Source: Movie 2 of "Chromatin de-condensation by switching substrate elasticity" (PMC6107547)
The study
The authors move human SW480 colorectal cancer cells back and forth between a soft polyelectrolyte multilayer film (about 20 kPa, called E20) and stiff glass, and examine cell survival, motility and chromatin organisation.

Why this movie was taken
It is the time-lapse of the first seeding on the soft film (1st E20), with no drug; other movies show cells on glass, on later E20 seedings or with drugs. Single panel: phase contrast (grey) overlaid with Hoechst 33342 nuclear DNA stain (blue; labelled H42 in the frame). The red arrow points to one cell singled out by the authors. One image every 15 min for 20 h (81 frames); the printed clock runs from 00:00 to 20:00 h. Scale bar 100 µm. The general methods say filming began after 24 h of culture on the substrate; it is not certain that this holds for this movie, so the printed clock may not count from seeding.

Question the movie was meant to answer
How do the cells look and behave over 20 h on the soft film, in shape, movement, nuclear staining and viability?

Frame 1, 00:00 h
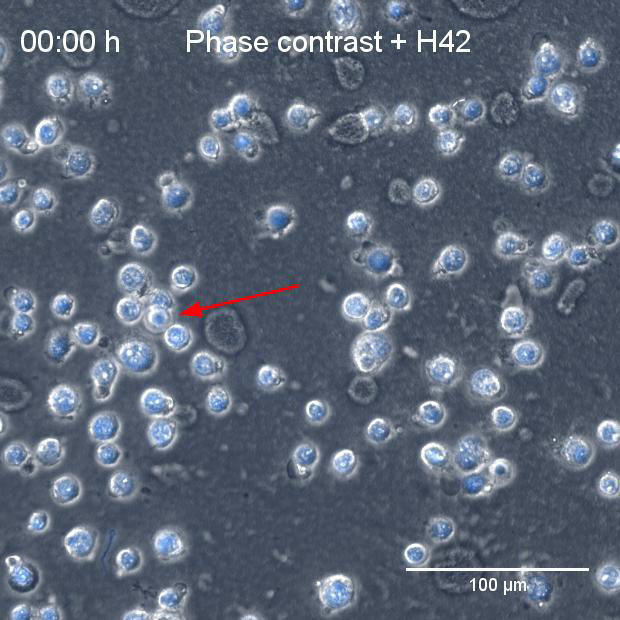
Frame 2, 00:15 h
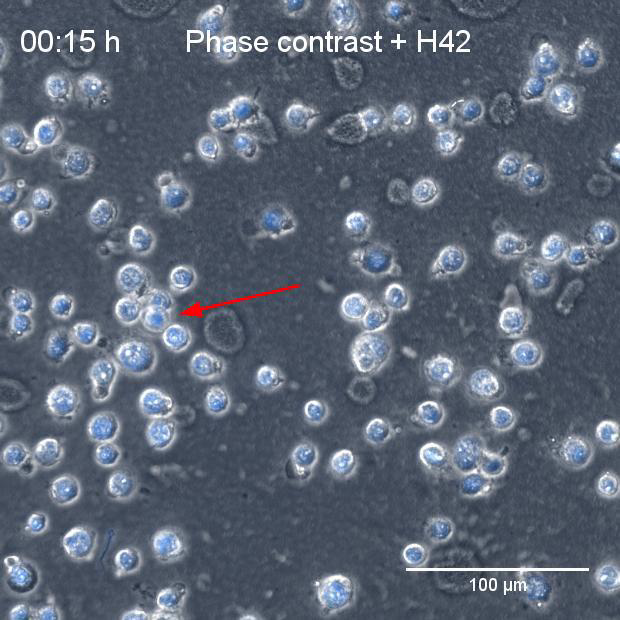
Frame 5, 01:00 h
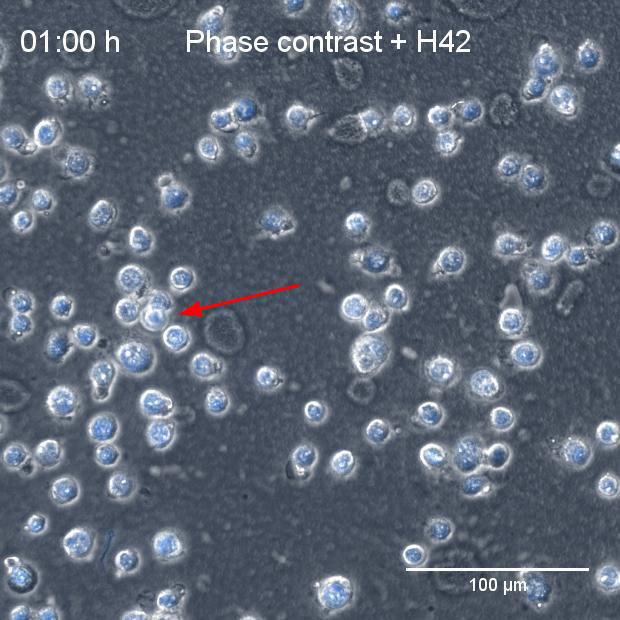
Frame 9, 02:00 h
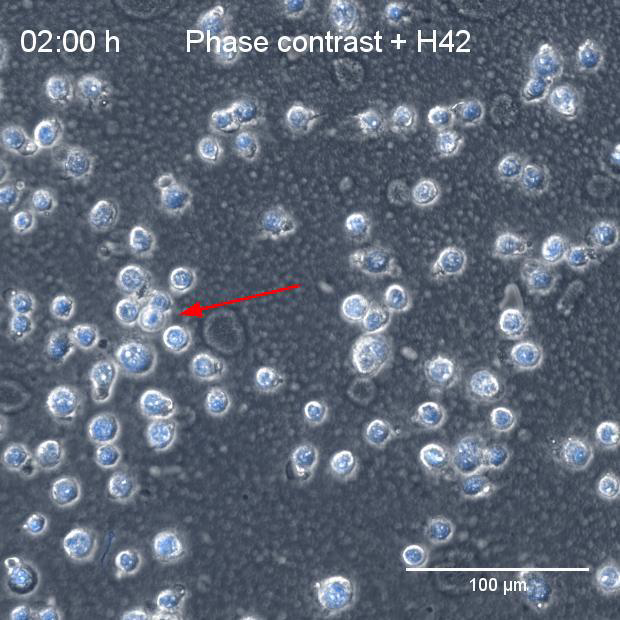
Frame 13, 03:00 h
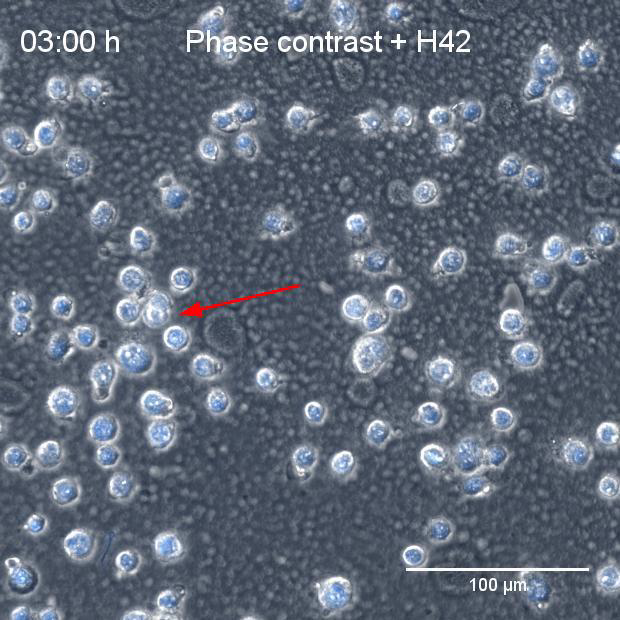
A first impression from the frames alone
Anucleate blebs and fragments slowly flatten and spread on the film although no intact cell does. The notes call the blebs fixed, but several smooth grey bodies change over hours. The cone on the right-hand cell starts as a soft, narrow dome. It gains a sharp border by about 04:00 to 05:00 and ends as a wider, angular sheet with concave edges. The free lozenges go from small and oval to larger, flatter, angular patches. The collapsed smooth-nucleus cell gains a flat grey tail. Meanwhile the cell bodies stay round. Inference: detached or dead membrane compartments may wet the film passively once cortical tension is lost, as vesicles do on charged surfaces. If so, the film is adhesive to membrane, and failure to spread comes from the cells rather than from a non-stick surface. This changes how 'weak adhesion' should be read.

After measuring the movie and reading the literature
Three grey DNA-free patches widen among dying cells
In one movie of cells on a soft polymer film, three smooth grey DNA-free bodies slowly widened over 20 hours while round cells kept their size, but the film surface also turned grainy, so the cause is undecided and spreading of cell membrane is not shown.

What cannot be shown comes first. Nothing in the movie identifies these bodies as membrane, shows that they touch the film, or tests cortical tension; there is no cell-free film control; and the one repeat test available came out negative.

SW480 cells first placed on soft E20 mostly die by lysis, and here the round bodies barely change. Of four grey DNA-free bodies named by the reader, three widen. Two free lozenges grow 2.1- and 2.8-fold in half-maximum area, and the cone beside a right-hand cell widens from 8.5 to 13.4 µm while its core dims to about a third and its rim stays bright. Drift is small and cell sharpness nearly constant; nine of ten round bodies stay within about 11% of their starting area, the tenth being poorly outlined. The fourth body, the tail of the collapsed cell, is already there in frame 1 and does not clearly extend. The cone's border does not sharpen at 4-5 h, and added angularity is slight apart from the cone's late corners.

The first reader left out the film. Over four hours the cell-free background fills with grains whose contrast then dips and rises again, and some patches with little or no signal in frame 1 end looking like the lozenges. This does not simply explain the widening: between frames 25 and 41 grains shrink slightly while both lozenges grow. But the lozenges' summed brightness rises by 64% and 140%, as added material or swelling would give, and grains also grow late. In Movie 3 a similar cone on a stable film keeps its width and brightness for 20 h; it may already have been flat.

I therefore put slow flattening of remnants or deposits at 45% and film change or accretion at 40%. The contrast with 'intact cells' is weak, because the paper counts 93% of cells as necrotic in this condition: the controls are probably mostly dead, and they did not spread either.

The paper does not report the widening. Its stills of this film at 24 h look grainy without comment. It already says the film permits non-specific adhesion, so the proposed rereading of 'weak adhesion' adds little. Flat membrane patches on polycations are known, whereas membrane vesicles resist flattening or rupture on common supports. What remains is a modest observation on three bodies in one field, with an undecided cause.

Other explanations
1. Film-driven change (about 40%): the film swells or restructures, or collects released cell material, and these bodies are carried or enlarged by it. FOR: film-wide grains appear de novo and some end as similar grey patches; lozenge brightness sums rise; the similar body on a stable film is static. AGAINST: grain and body time courses differ over frames 25-41 and the bodies predate the grains. Untested: E20 without cells.
2. Focus or display change (about 8%): FOR: background contrast changes and flat ghost outlines fade. AGAINST: cell gradients nearly constant, 9 of 10 round bodies keep their size, separate edges advance steadily.
3. Active spreading of a living fragment (about 7%): FOR: late pointed arms on the cone. AGAINST: slow change with no ruffling or retraction in sampled frames or kymograph, in a condition dominated by lysis. 
The 'no intact cell spreads' contrast is insecure: the paper scores 93% of 1st-E20 cells as necrotic at 24 h (n=11258), so most round controls are probably dead. If loss of tension were enough, they should spread too; the 10 measured did not, although residual cytoskeleton could hold them.

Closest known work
Nearest: PMC7177368 (opened): CHO cells adhered to poly-lysine and lysed hypotonically leave flat plasma membrane patches. Same: dead-cell membrane lies flat on a polycation. Differs: deliberate lysis on rigid support, no slow expansion; its blebs would not flatten on mica for AFM, against assuming blebs spread by themselves.
PMC3805547 (opened): same laboratory, film and cells; lysis with release of cytoplasm on soft films. Differs: 2.5 h films of mitotic cells; passages found do not mention widening bodies or graining.
PMC5680215 (opened): plasma membrane vesicles do not easily rupture on conventional supports. Tempers the wetting idea.
PMC10043271 (not opened, abstract opening): liposomes with a model actin cortex adhere, spread and rupture. 
Left as new: only the hour-scale widening of three unidentified bodies on E20, and the unreported time course of film graining. Searches for graining and for ghosts flattening on cationic surfaces gave nothing closer.

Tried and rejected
Cone segmentation leaked after frame 41 and the first edge tracker failed as the core dimmed; replaced by a check, where y=288 at frames 33-41 also leaks and was not used. First de novo patch script crashed, rerun in a check. Patch (330,133), labelled de novo in a check, proved to be sliding bodies near a vanished ghost and was not used. In Movie 3, the unrestricted edge finder and local drift estimate of a check were captured by a moving neighbour cell and discarded; the windowed measure of a check jumps by 1-4 px between two nearby right-edge gradients, so its small decrease is not read as shrinkage. Drift, gross defocus and shared grain contrast were rejected as the sole cause.

